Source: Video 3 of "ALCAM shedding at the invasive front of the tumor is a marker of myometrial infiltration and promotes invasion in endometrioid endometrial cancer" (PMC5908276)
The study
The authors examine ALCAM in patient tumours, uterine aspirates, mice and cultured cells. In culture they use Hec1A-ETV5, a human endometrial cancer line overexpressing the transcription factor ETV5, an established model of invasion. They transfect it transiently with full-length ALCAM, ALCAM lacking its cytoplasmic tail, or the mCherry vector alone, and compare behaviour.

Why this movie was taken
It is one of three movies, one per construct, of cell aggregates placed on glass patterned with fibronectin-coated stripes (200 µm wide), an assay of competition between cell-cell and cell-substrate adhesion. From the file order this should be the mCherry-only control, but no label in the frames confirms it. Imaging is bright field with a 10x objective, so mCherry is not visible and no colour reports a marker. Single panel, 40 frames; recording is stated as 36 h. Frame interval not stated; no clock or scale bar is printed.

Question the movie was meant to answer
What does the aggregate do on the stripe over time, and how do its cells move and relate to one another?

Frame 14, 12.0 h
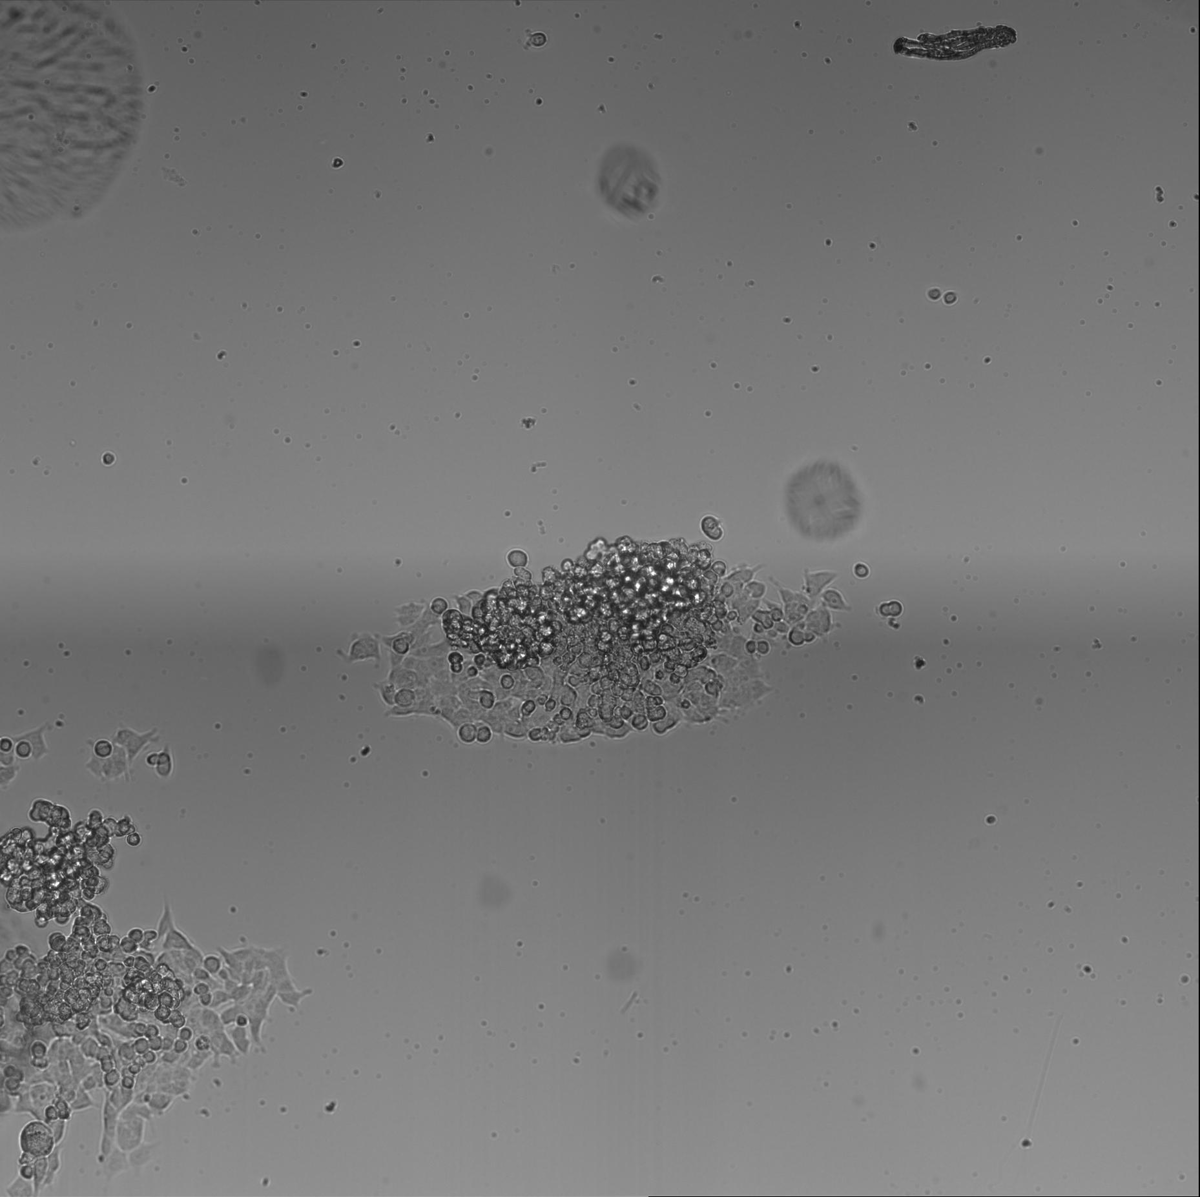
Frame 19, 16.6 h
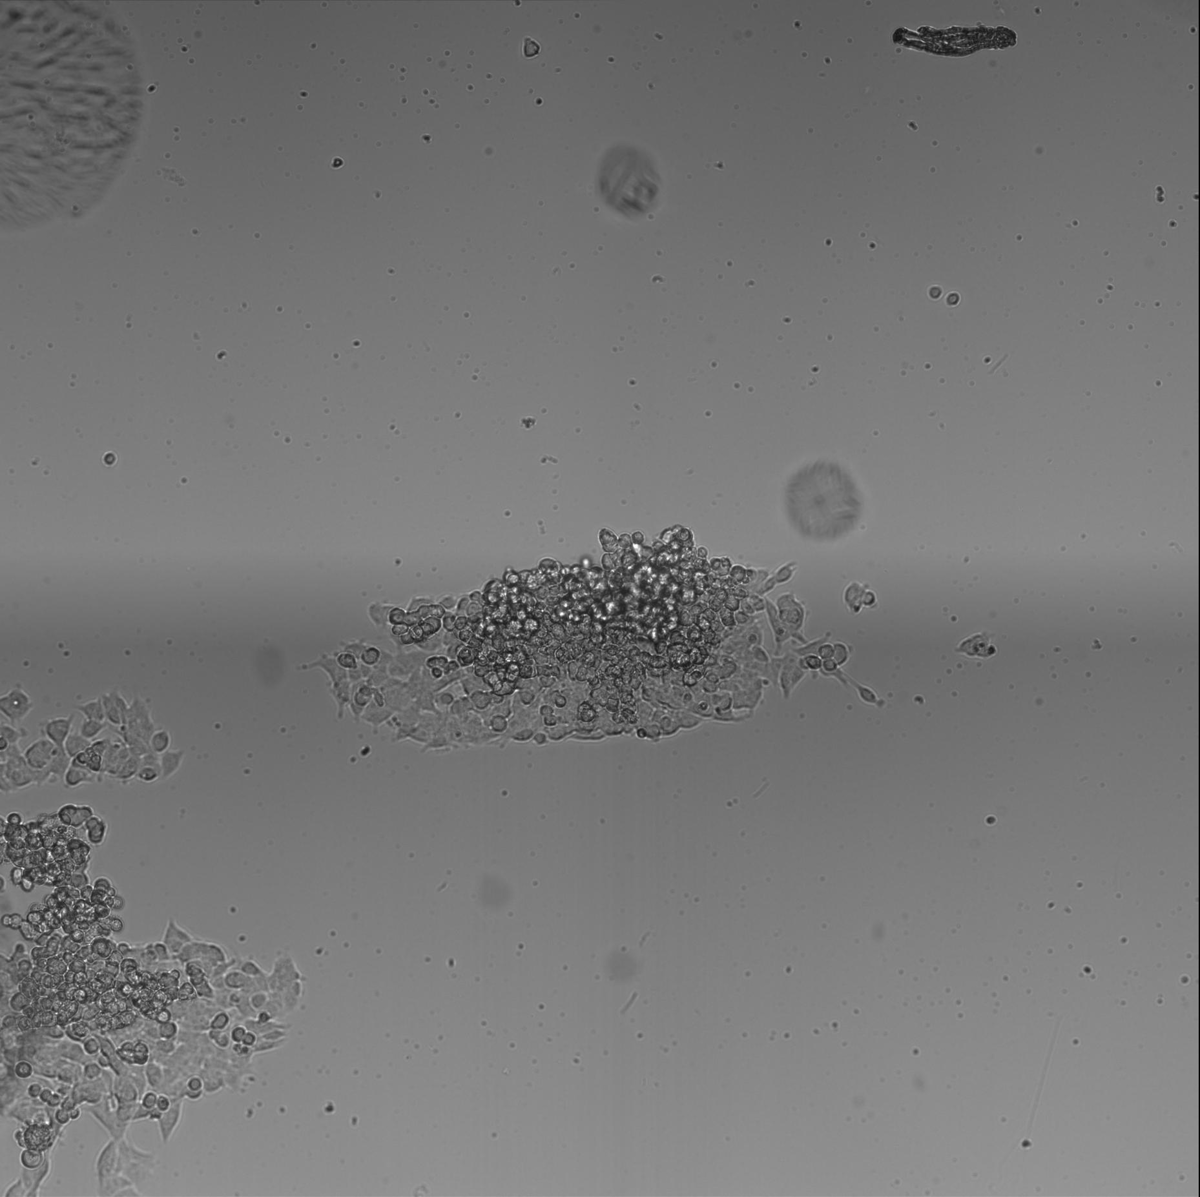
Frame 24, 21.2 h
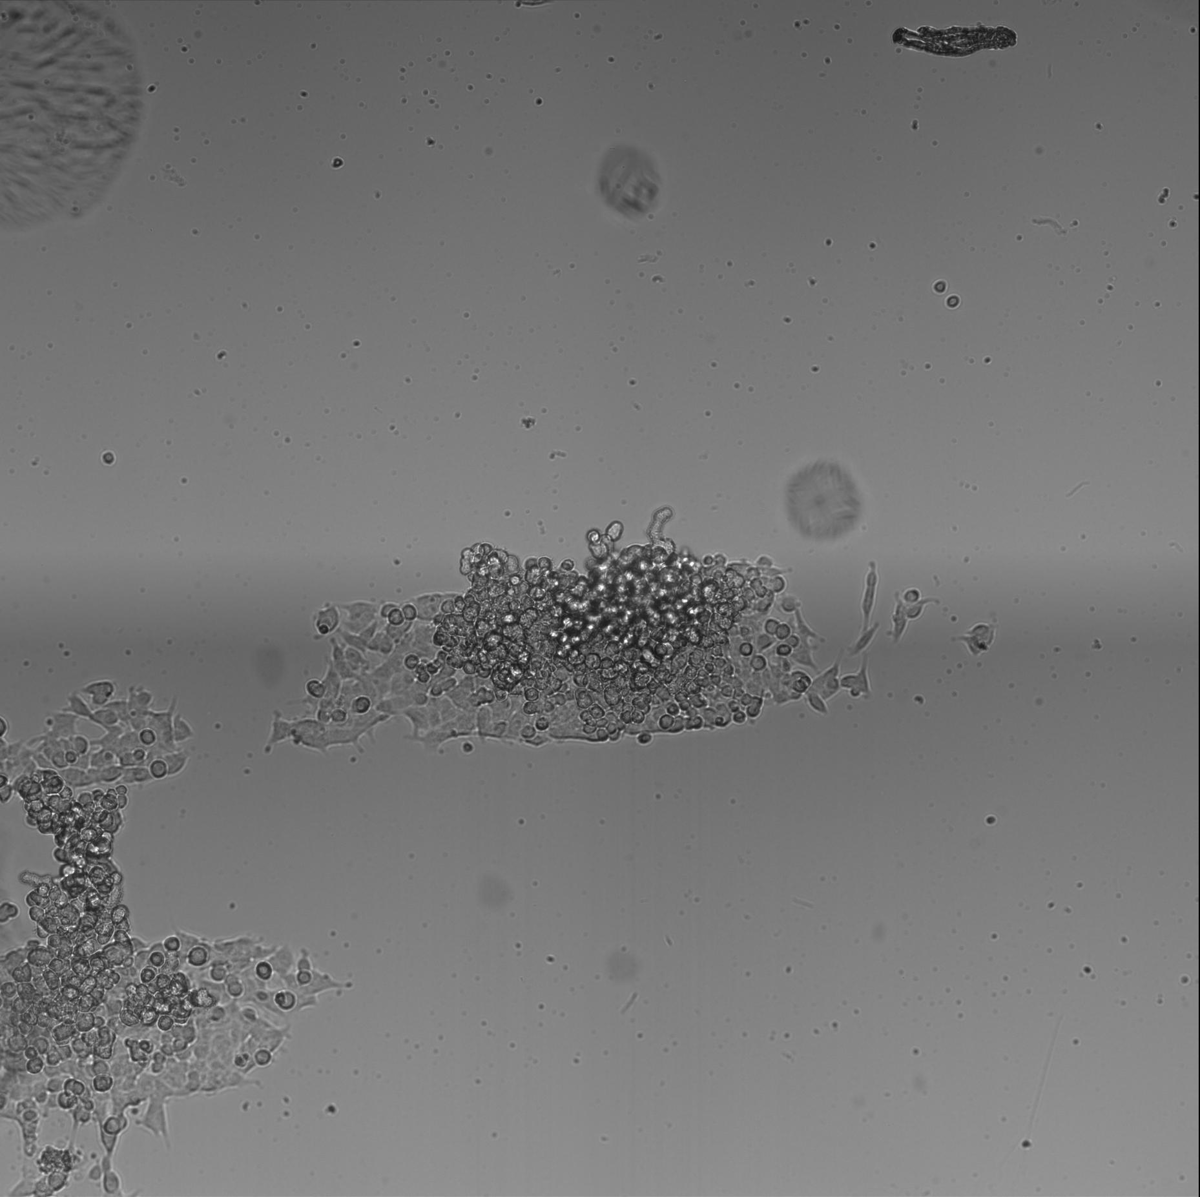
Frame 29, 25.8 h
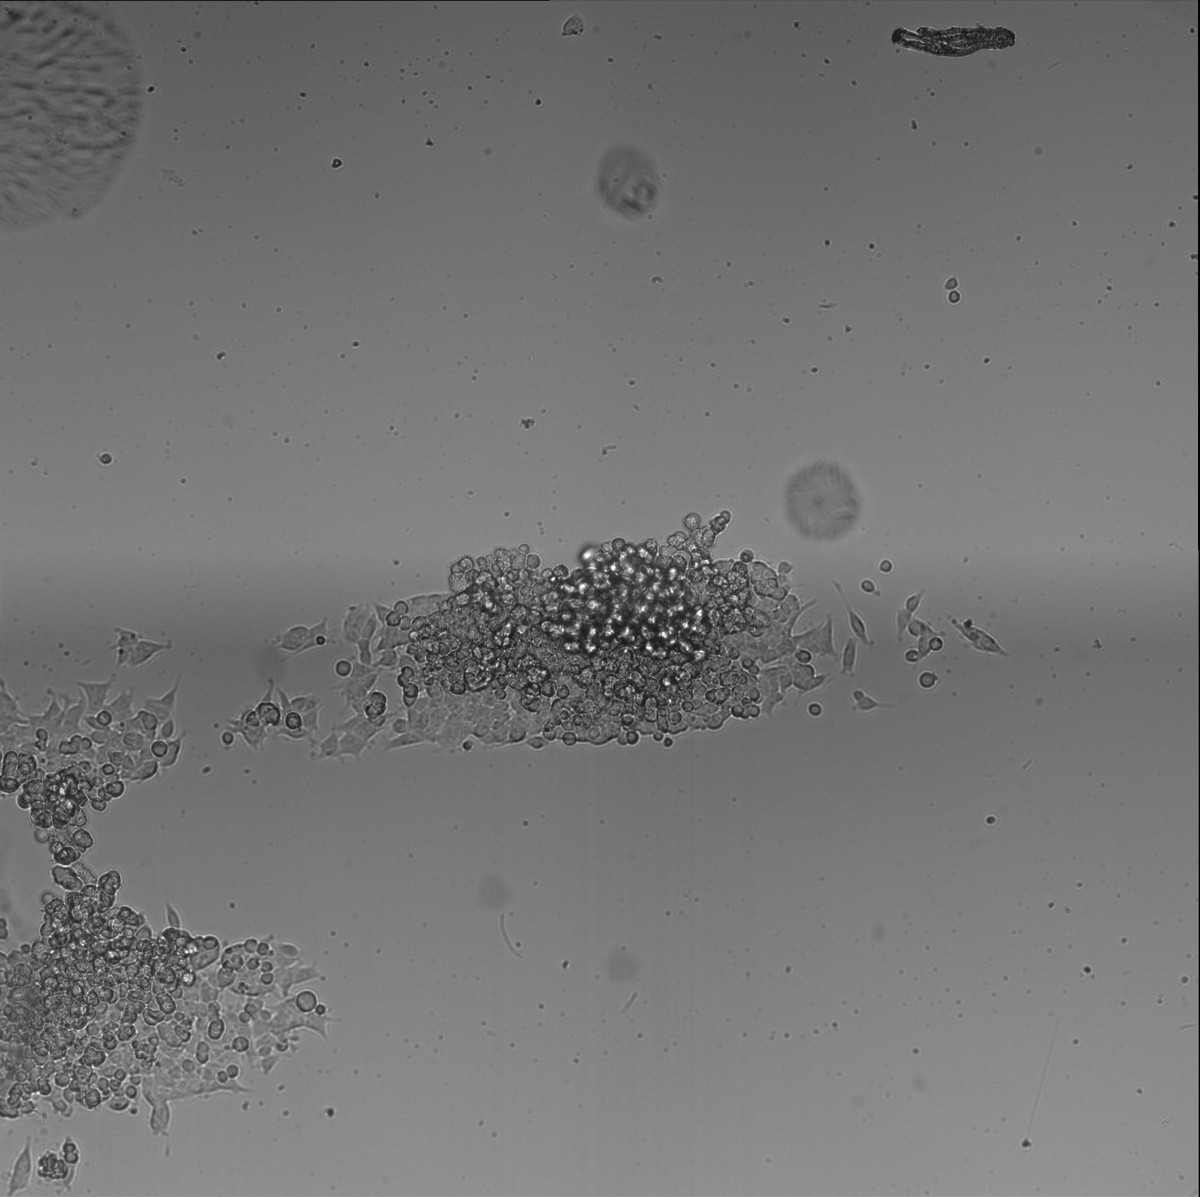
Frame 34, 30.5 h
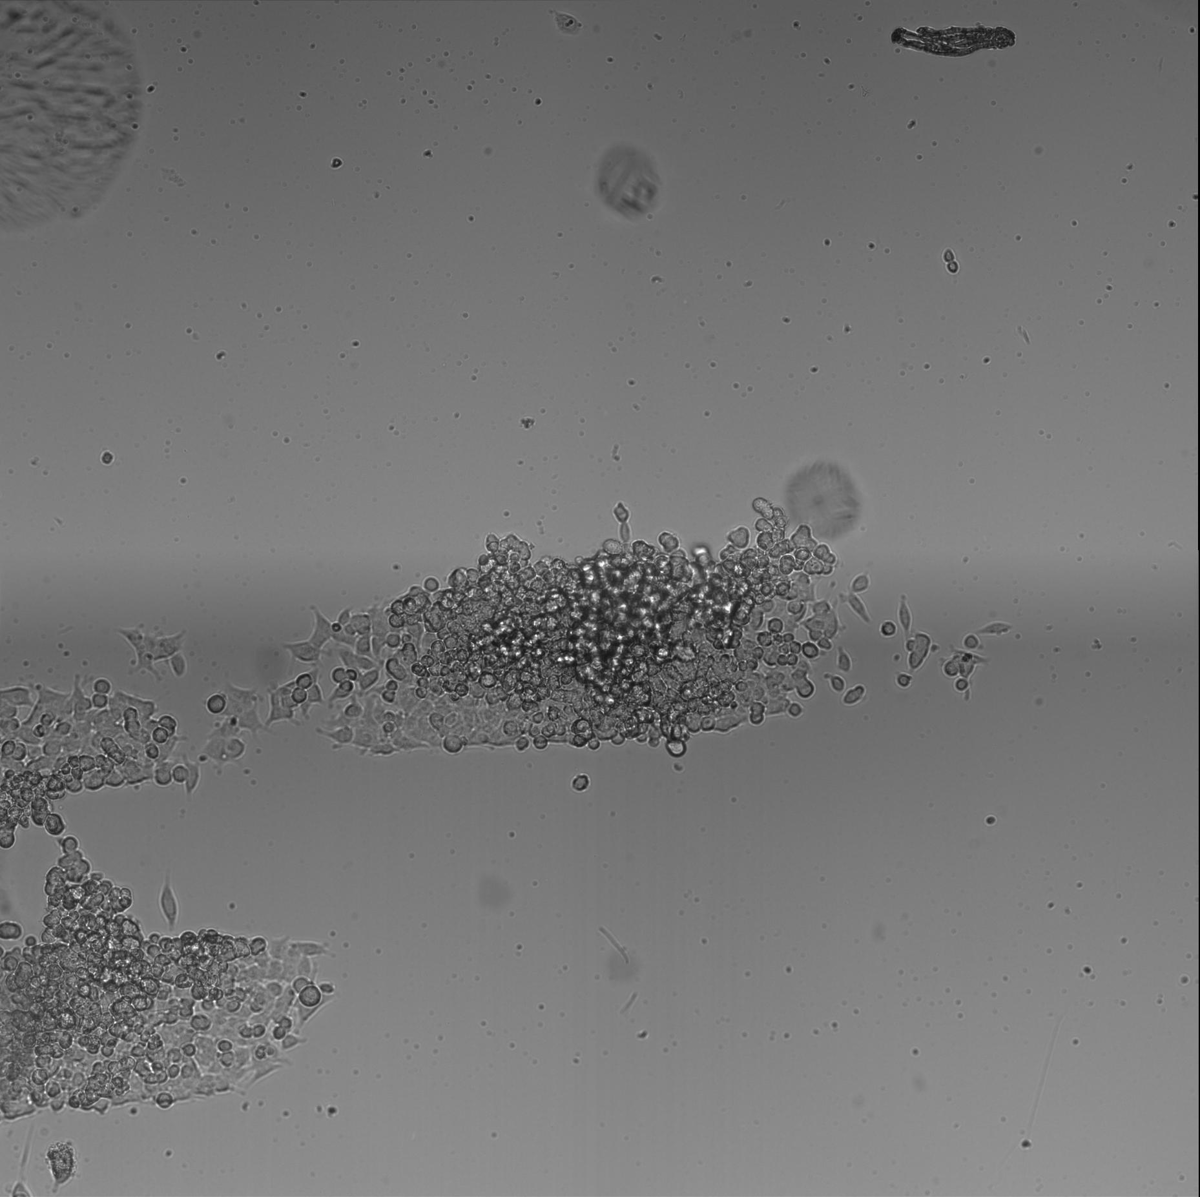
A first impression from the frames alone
Cells repeatedly reach off the stripe at nearly the same point along the fan's upper edge. Seen: a pointed cell projects upward from the fan's upper edge at 11.1-12.0 h. Pointed cells appear at close to the same position along the stripe at about 16.6 h and again at 24.0-25.8 h. The cell that leaves the fan by 27.7 h stands there too, and the later strand is rooted there, although the cells at the edge turn over in between. Inference: the site may belong to the substrate, such as a narrow adhesive line crossing the gap, rather than to one exploratory cell. No line is visible at that spot. An alternative is that the first cell left matrix that later cells reused. The notes treat these protrusions as separate events.

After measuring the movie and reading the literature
Cells repeatedly leave a stripe at one spot
Over about 30 hours, cells at one border of an adhesive stripe reached into the bare zone at the same spot in four or five separate episodes; unintended guiding lines on the glass are the likeliest cause, but no line could be seen at that spot beforehand.

The key test, imaging protein or topography at the site, cannot be made from these files, and the optical search for a line there before cells arrive was negative (z about 1). The cause is therefore inferred.

What is seen is firm. Cells on a fibronectin stripe should stop at its border. At the upper border of the neighbouring fan, a pointed cell or fibre stands at x=163-177 in 26 of 40 frames, in four episodes separated by frames with no detected tip, or five by eye. The maxima fall within 8 px of a border that grew beyond 100 px. Chance gives 8e-5 to 1e-3 for five episodes, about 1e-3 to 1e-2 for four; all post hoc (a check and hand calculation). The last cell stands there from frame 26, separates by frames 31-32 and precedes a strand. On the opposite border, 7 of 38 peaks gather at x=166.

The reader's guess of a substrate feature is the likeliest reading (0.7). In the same movie, two slanted lines are visible below the fan before cells reach them, and files of cells later run along both. In s002, off-stripe cells sit in narrow, near-parallel files perpendicular to the stripes. This is 1 of 2 other movies; s003 shows one site that may be one cell.

Several results go against it. The trace at the upper site appears only after visits. The visible lines below the fan fade by frames 33-40, so they may be residue. In s002, no tracks could be made out in the first frames, only 2 of 8 sampled points were clearly vacated and reoccupied, one gap is largely filled by cells, and tracks do not align across the stripe. Cell-laid trails, known from PMC8257581 (opened), remain a live rival (0.18); they do not readily explain parallel files in s002.

The paper does not mention crossing lines in the passages read. Its Fig. 4D shows perpendicular files in the Cherry row, and the text treats spindle-shaped, individual migration as a property of those cells. If coverslips differ in lines, part of that contrast could come from the glass; with one movie per construct this is untested. Fig. 4D also suggests that this movie is ALCAMcytoless, not the control.

Guidance along lines is known biology, and unwanted printing is a known defect (PMC4718951, opened). What is left as new is small: one recurrent exit site and a caution for reading this assay. Labelled fibronectin before seeding would settle it.

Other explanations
1) Trail reuse, about 0.18 as sole cause: early cells left matrix or fibres that later cells followed. For: trace only after visits (z=2.5-3.3), a thin fibre in frames 22-25, footprints known in PMC8257581. Against: does not explain the same x on the opposite edge or the parallel files of s002. 2) Persistence of one cell or local edge geometry, about 0.08: frames are 0.9 h apart, identity cannot be tracked, and frames 22-35 are unbroken. Against: the tip is lost at 15 and 21 and returns with different shapes. 3) Chance, about 0.04: P=8e-5 to 1e-2 according to episode count and edge length, post hoc. 4) Imaging artefact: drift, specks and camera columns do not account for the tips, which are cells in registered frames.

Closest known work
Nearest opened: PMC8257581 (passages): single MDCK cells on printed fibronectin tracks deposit fibronectin and laminin footprints that draw them back. Same: reuse of a path. Different: deliberate tracks, stained matrix, single cells. PMC4718951 (opened, passages): collapse of stamps prints protein where none was meant. Same kind of pattern defect; no cells, and stamping is not stated in the source passages read. Abstract only, not opened: PMC6481732 (fibronectin lines direct migration), PMC7357833 (contact guidance from gap avoidance), PMC7511357 (bridging matrix gaps), PMC10431708 (tracks left by fibroblasts). Left as new: only the repeated exit at one spot in this assay, and the warning that off-stripe files may reflect the coverslip.

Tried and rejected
Pre-existing line at the upper site: not detected. Whole-stack median showed a line at x=165-173, but windowed medians put it mostly down to later cells, so not counted. One straight line through both edges: the upper slope extrapolates to about x=196 at y=1150, observed 166, so rejected unless the line bends. Alignment of s002 tracks across the stripe: negative. s003 as a repeat: dropped, since it may be one cell; its lower-edge maxima before frame 30 are mainly a fixed speck at x=635. Registration of s002 failed for frames 1-2 and later drift of about 5 px was not corrected.

